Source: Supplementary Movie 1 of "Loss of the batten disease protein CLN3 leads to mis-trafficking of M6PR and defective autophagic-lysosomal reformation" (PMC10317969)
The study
The authors remove or overexpress CLN3 in cultured human cells, mainly the retinal pigment epithelial line ARPE19, and examine protein trafficking between the Golgi and lysosomes and the lysosomes themselves, in fed and starved cells.

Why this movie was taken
It shows lysosomes live in cells overexpressing internally HA-tagged CLN3 (CLN3-innHA), induced with doxycycline for 40 h and deprived of serum and glutamine for the last 16 h, a treatment used to induce autophagic lysosomal reformation (making new lysosomes from old ones). Lysosomal membranes carry LAMP1-mCherry (apparently the white signal); the blue is presumably Hoechst-stained nuclei, per the methods. Single panel, Airyscan confocal super-resolution. The methods give 3 s between frames for at least 50 cycles for such movies; playback is 5 frames per second. No clock is printed. The scale bar has no printed length and none is stated for the movie.

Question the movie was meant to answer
What do LAMP1-labelled lysosomes look like, and how do their shape and position change over time, in starved cells overexpressing CLN3?

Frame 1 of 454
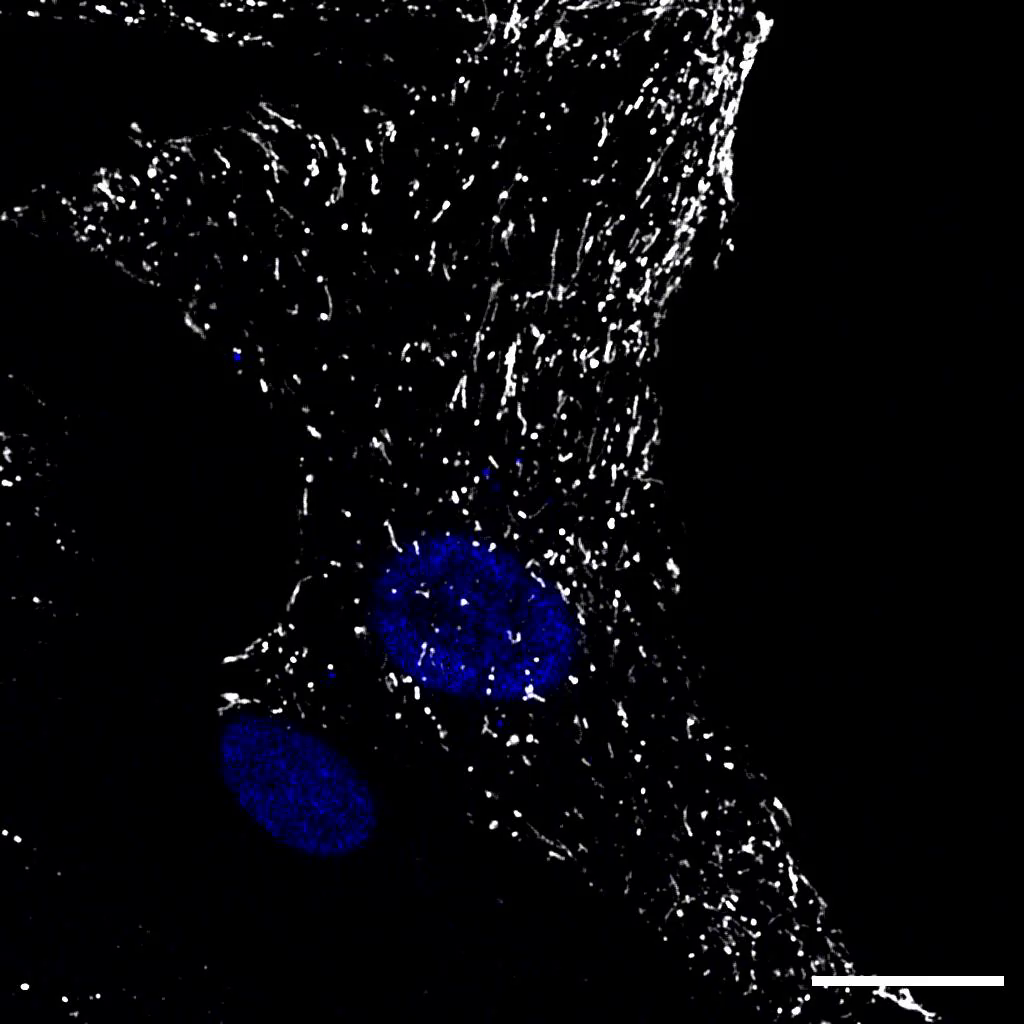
Lysosomes are acidic degradative organelles that motors carry along microtubules, dynein toward the cell centre and kinesins toward the edge. During prolonged starvation, autophagosomes fuse with them and use up free lysosomes. In autophagic lysosomal reformation, described in other cells, mTORC1 reactivation, clathrin and phosphoinositides bud membrane from autolysosomes, kinesin-1 (KIF5B) pulls it into tubules, and dynamin-2 helps cut these into proto-lysosomes that mature again. The experiment asks how this compartment looks and moves when CLN3, a lysosomal membrane protein, is in excess. CLN3 itself is not seen, only LAMP1-mCherry.

After 16 h of deprivation, the main cell already holds a highly tubulated, fragmented lysosome population: hundreds of small puncta mixed with thin threads, some ending in a bright bulb, and no obvious swollen vacuoles. The lysosomes spread through the cell's long arms and crowd along its margins, rather than gathering beside the nucleus as starved lysosomes often do elsewhere. Many threads run parallel to the cell's long axis, probably along microtubules. Puncta over the nucleus probably lie above or below it. The neighbouring nucleus has little LAMP1 around it, probably because that cell expresses little reporter. This fits active reformation, but one still frame cannot show budding or scission, nor attribute the pattern to CLN3.

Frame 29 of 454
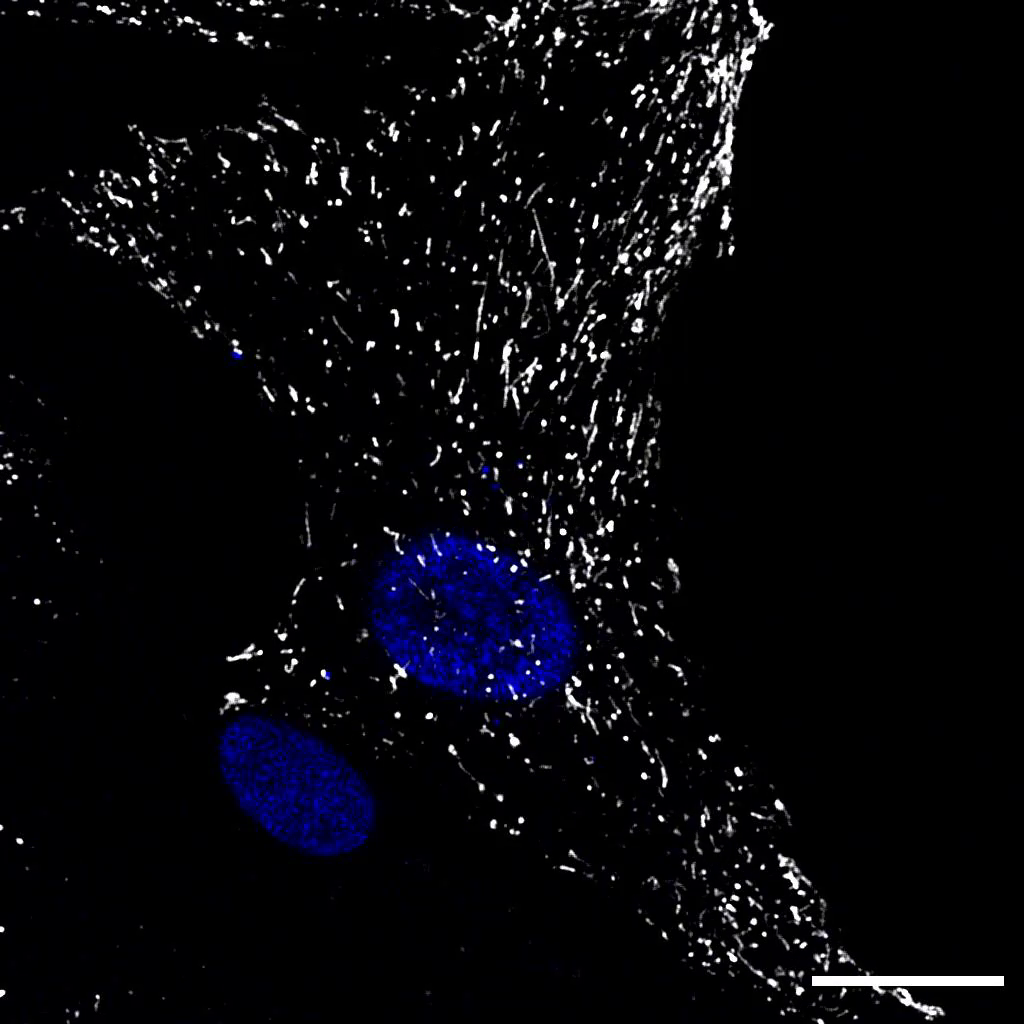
The lysosomes are being continually reshaped and moved while their overall distribution holds, so after 16 h of starvation this is a steady turnover, not a collapse toward the nucleus. Between the main nucleus and the upper arm, a thick LAMP1 cluster first gains a second slanted limb, then thins to a few threads and puncta. Just beyond it, a fine tubule appears midway, stays along roughly the same line and is longest at the end, probably drawn out along a microtubule by kinesin. A nearby V-shaped pair of threads gives way to a single strand.

Small puncta change places from one view to the next, whereas the dense margin bundle and a short thread at the nuclear edge largely persist, perhaps because they are tethered. Thinning of the cluster could mean scission, but tubules sliding apart or leaving the focal plane would look alike, and no single cut can be followed. Nothing here isolates CLN3's effect.

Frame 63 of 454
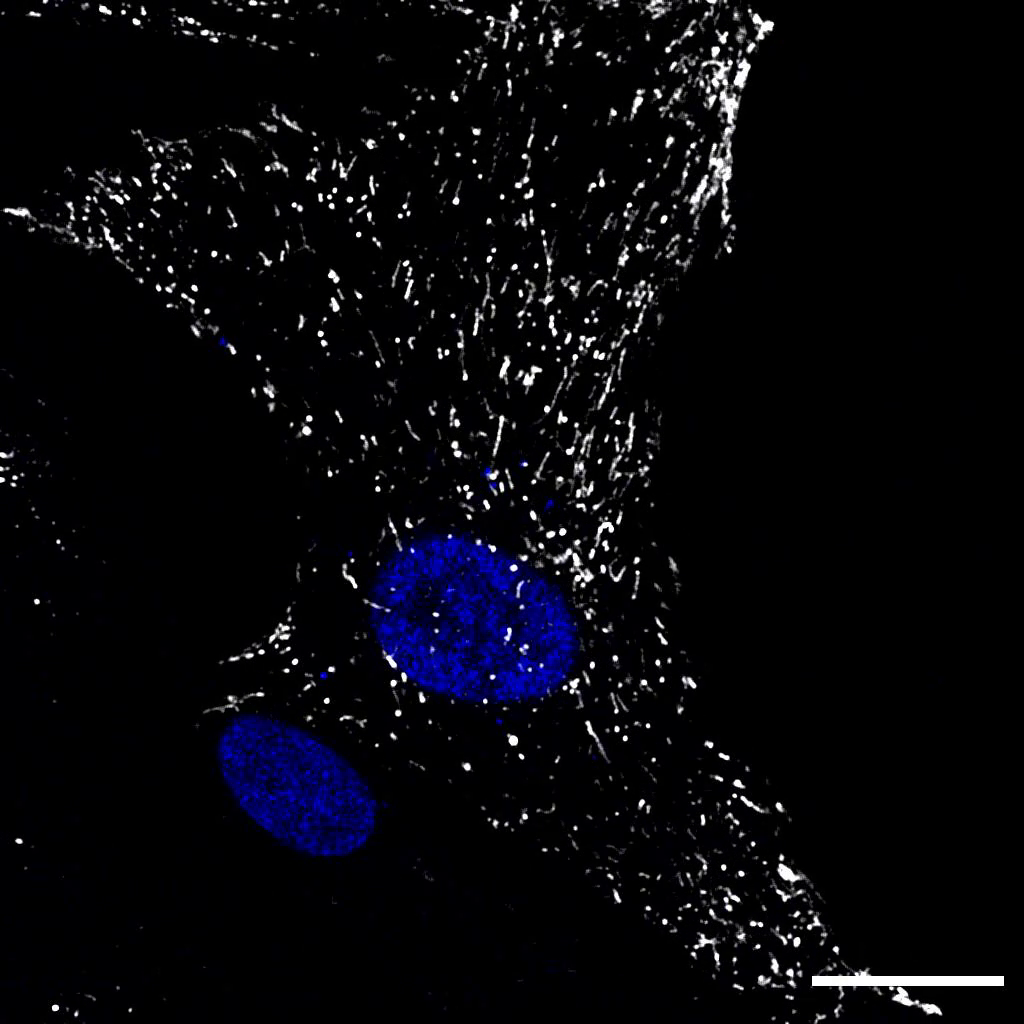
The lysosomes now give clear signs of tubule release, while the population shows no net shift toward the nucleus. From the thick cluster between the main nucleus and the upper arm, a thin tubule lengthens toward the nucleus early in the interval. Over the next few images its upper end loses contact with the cluster, and it moves on toward the nucleus as a free rod. Beside it, a looped body joined to the same cluster is replaced, from one image to the next, by a row of small puncta. Scission in lysosomal reformation should look like this, with motors pulling along microtubules to supply the tension, perhaps dynein for the inward-moving rod. Separate lysosomes that only touched and then slid apart would look the same, so neither event proves a cut.

A rod then lies along the lower part of that path to the end, which suggests a lasting microtubule track. Next to the neighbouring nucleus, compact LAMP1 clusters have been drawn out into slender threads, probably by motor pulling. The margin bundle persists but dims slowly while both nuclei brighten, so the focus is probably drifting. No swollen lysosomes appear, and nothing here assigns the tubulation to excess CLN3.

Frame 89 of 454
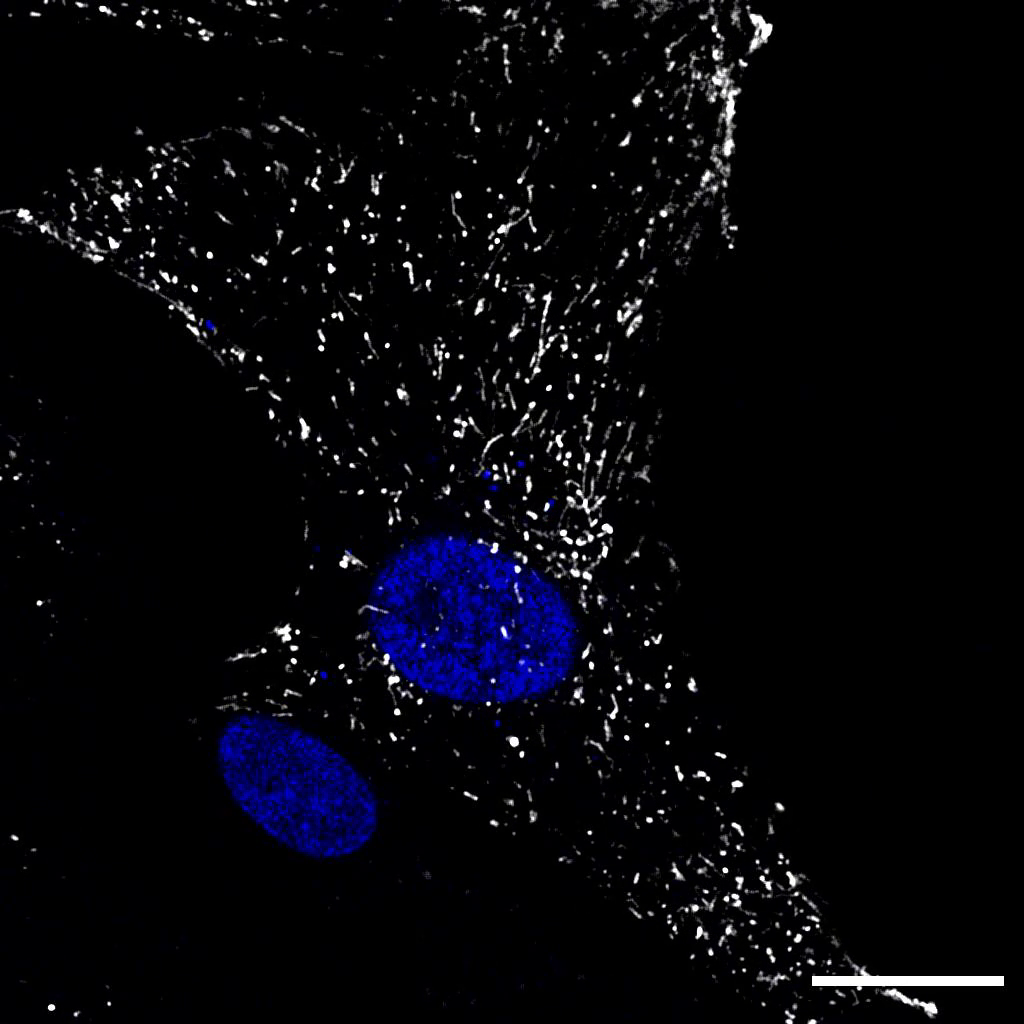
The lysosomes are now also forming longer, bent and branched tubules between the main nucleus and the upper arm, some crossing the cell's long axis. Just above the nucleus, a short branching group gives way to a long oblique thread, then to a shorter curved one. Farther up, a forked tubule keeps its general shape through the second half of the interval. Motors pulling one lysosome along crossing microtubules could produce such forks, though overlapping tubules would look the same. Lasting forks suggest that tubules are not always cut promptly, but scission itself is not resolved.

By the end, several threads fan out from the dense cluster at the nucleus's upper shoulder, perhaps along microtubules converging there. Along the concave margin, scattered puncta give way to a nearly continuous LAMP1 line, while the opposite margin bundle thins. Both changes are gradual and run in step with steady brightening of both nuclei, so slow focus drift explains them better than lysosomes crossing the cell: the two margins probably lie at different heights. The short nuclear-edge thread still persists, and the population remains dispersed.

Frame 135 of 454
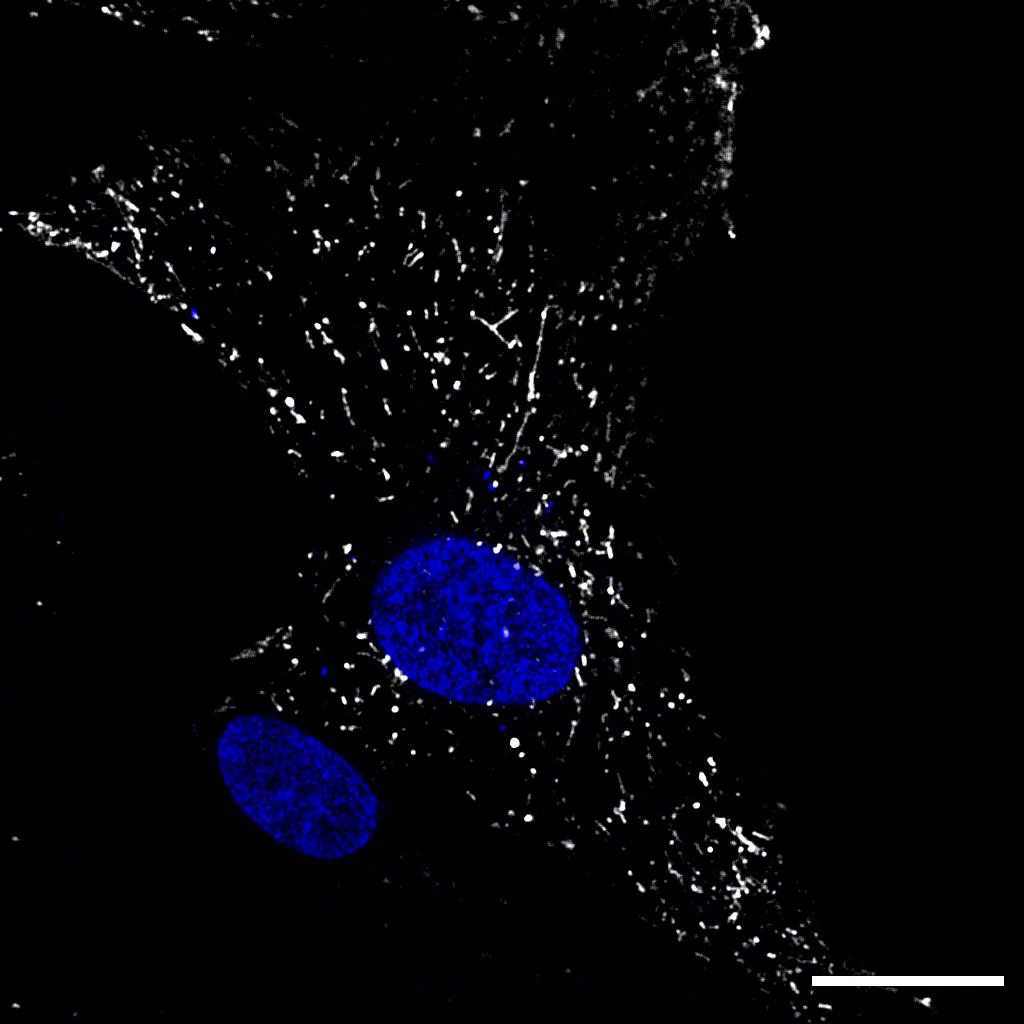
The lysosomes keep tubulating along established tracks, and one now becomes the longest continuous tubule so far in this region. The forked tubule above the nucleus gives way to a bent thread, then a straighter one that lengthens late toward the nucleus, with a bright swelling midway. Kinesin or dynein pulling membrane along a microtubule could do this, though end-to-end fusion or alignment of separate tubules would look similar. Beside it, a cross-shaped structure appears late and then opens into a branched form, either one lysosome pulled along crossing microtubules or overlapping tubules.

The dense cluster at the nucleus's upper shoulder disperses into scattered puncta and short rods over the second half, without one visible cut. The short nuclear-edge thread fades by the end, so it was either not permanently tethered or left the focal plane; one large round lysosome below the nucleus does stay put. LAMP1 keeps fading in the outer arm while both nuclei remain bright and the concave side loses little, which points to continued focus drift rather than bleaching or lysosome loss.

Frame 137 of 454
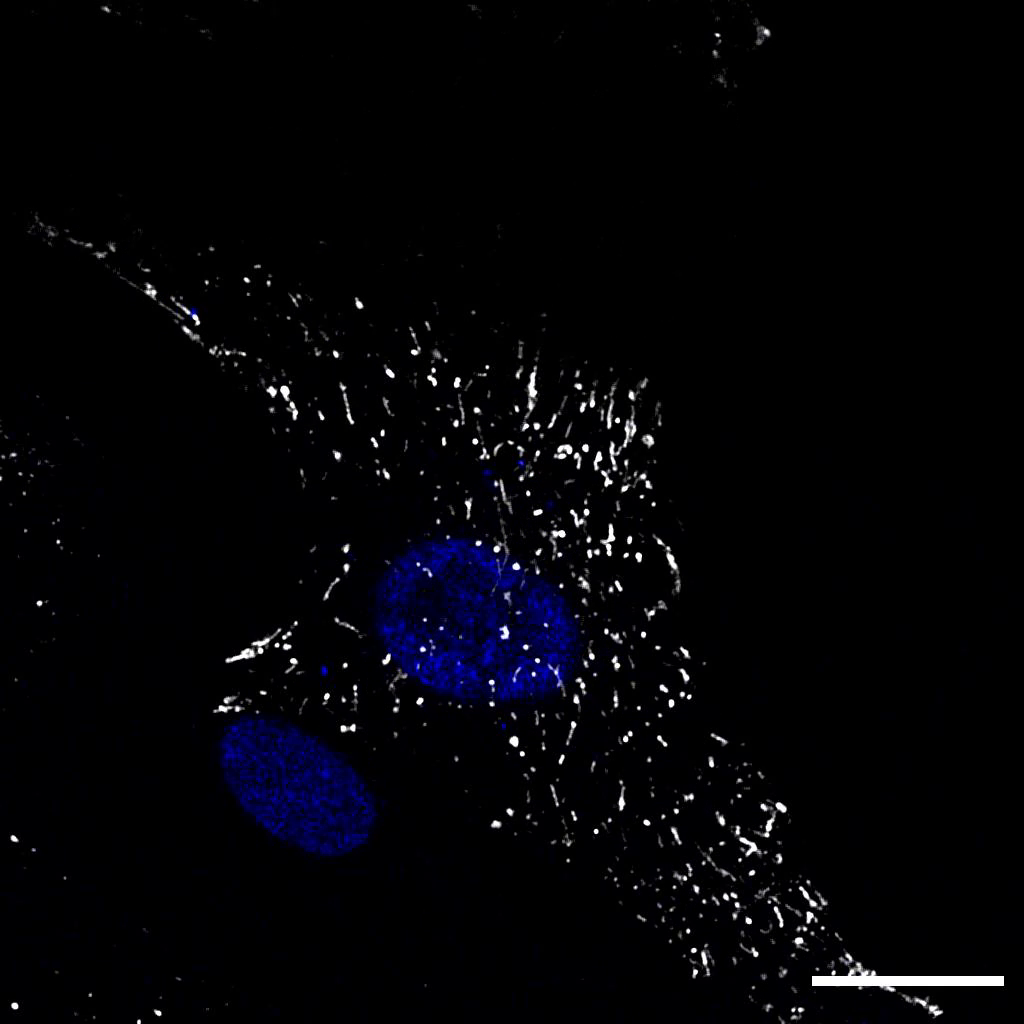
The lysosomes have probably not relocated; the optical section has moved. From one image to the next, LAMP1 vanishes from most of the upper arm while both nuclei stay in place and dim. No transport process would empty a whole arm that fast, and the arm's loss continues the slow fading already under way.

Other regions change differently: LAMP1 stays bright around the nuclei and in the lower arm, where puncta and fine threads now lie sharply across the main nucleus, and the nuclei dim after a long brightening. The focus may therefore have changed part-way through this single scan, so the arm and the nuclei need not be shown at one level. The threads over the nucleus show that lysosomes and tubules run above or below it, but not which.

The long tubule and branched structure are lost from view, which is not evidence of scission. The round lysosome below the nucleus remains near its earlier position. Because LAMP1 stays bright here, the earlier dimming of the outer arm was more likely focus drift than bleaching, and some earlier fading, including the nuclear-edge thread's, may have been too.

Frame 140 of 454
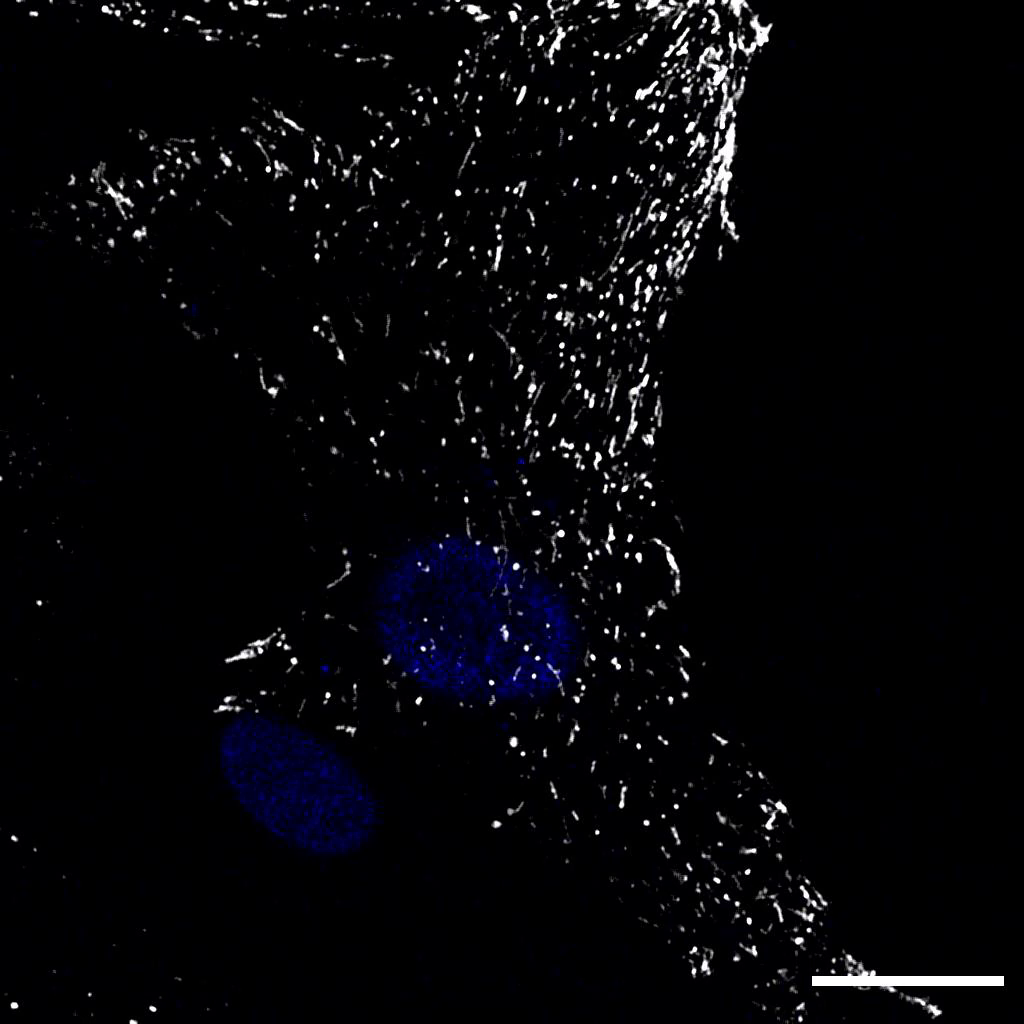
The lysosomes of the upper arm were there all along. In the very next image the arm is again packed with hundreds of LAMP1 puncta and short tubules, too many and too far from the nucleus to have been transported in a few seconds. The outer margin again carries a dense bundle of tubules aligned with the edge, probably along microtubules, at close to its brightness at the start of the movie, so little of the earlier dimming was bleaching.

The puncta over the main nucleus and in the lower arm, the curved lysosome cluster beside the nucleus and the round lysosome below it almost match the previous view, whereas the upper arm does not. The previous view therefore probably caught a refocus in the middle of its scan: the arm at the old, drifted level, the nuclei and lower arm already near this one. The near match also shows that many lysosomes hardly move in one image interval.

Both nuclei are dim where the arm is sharp. If the thin arm hugs the substrate, this level is low in the cell, and the puncta and threads crossing the nuclear outline probably lie beneath it.

The long tubule and branched structure cannot be matched confidently to any thread here, so whether they were cut remains unknown.

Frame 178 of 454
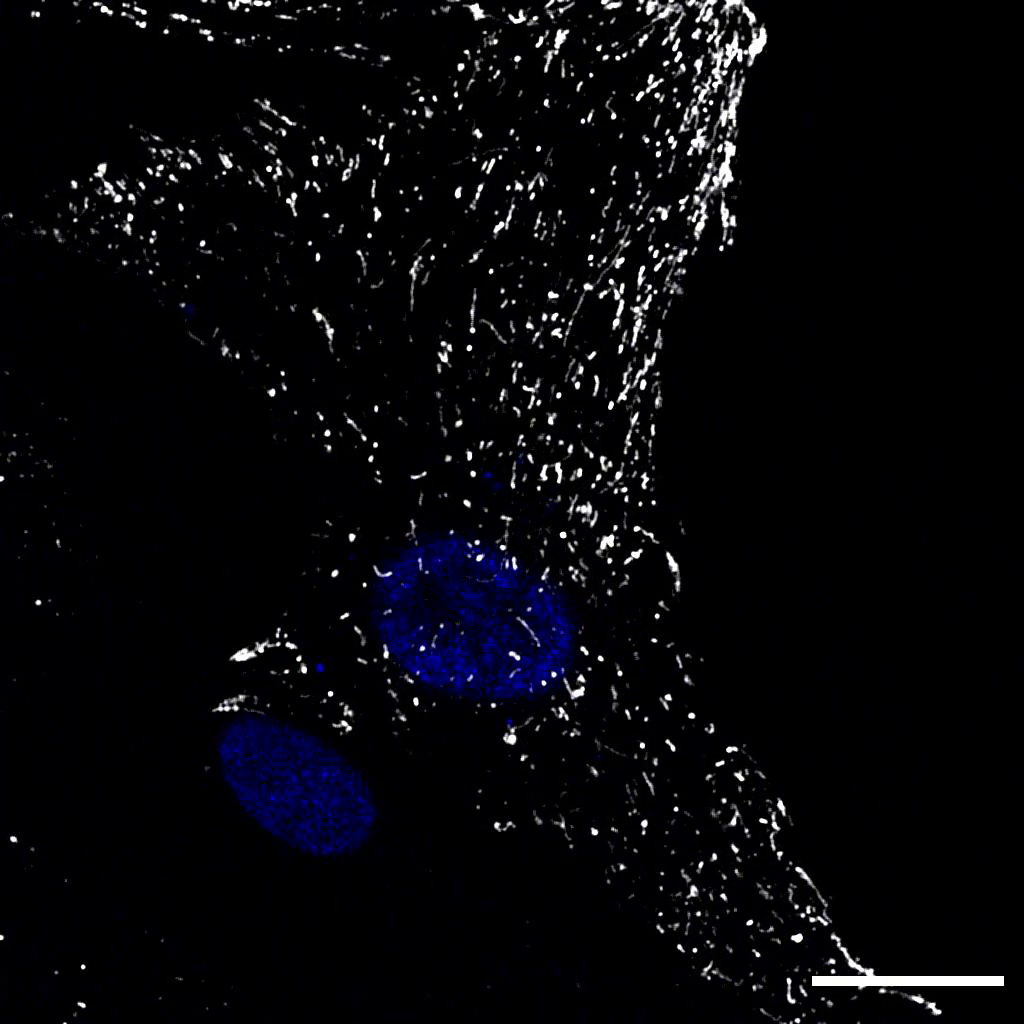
The lysosomes of the upper arm go on remodelling without net relocation: puncta and short tubules exchange places, yet the arm stays full and no perinuclear cluster forms. Just inside the outer margin bundle, fine oblique tubules repeatedly occupy nearly the same line, supporting a lasting microtubule track, although the individual tubules cannot be followed. In contrast, an elongated lysosome toward the concave margin holds its place while its thin tail changes, as if its body were anchored and motors pulled on one end. The curved cluster beside the main nucleus and the round lysosome below it also stay put, so a less mobile fraction does exist.

Over the main nucleus, some puncta give way to short curved threads, and along the lower arm's outer edge LAMP1 forms a longer, nearly continuous line by the end. Tubule extension or end-to-end alignment could explain both; the gradual brightening of the main nucleus also allows slight focus drift. Neither scission nor a CLN3-specific effect can be established here.

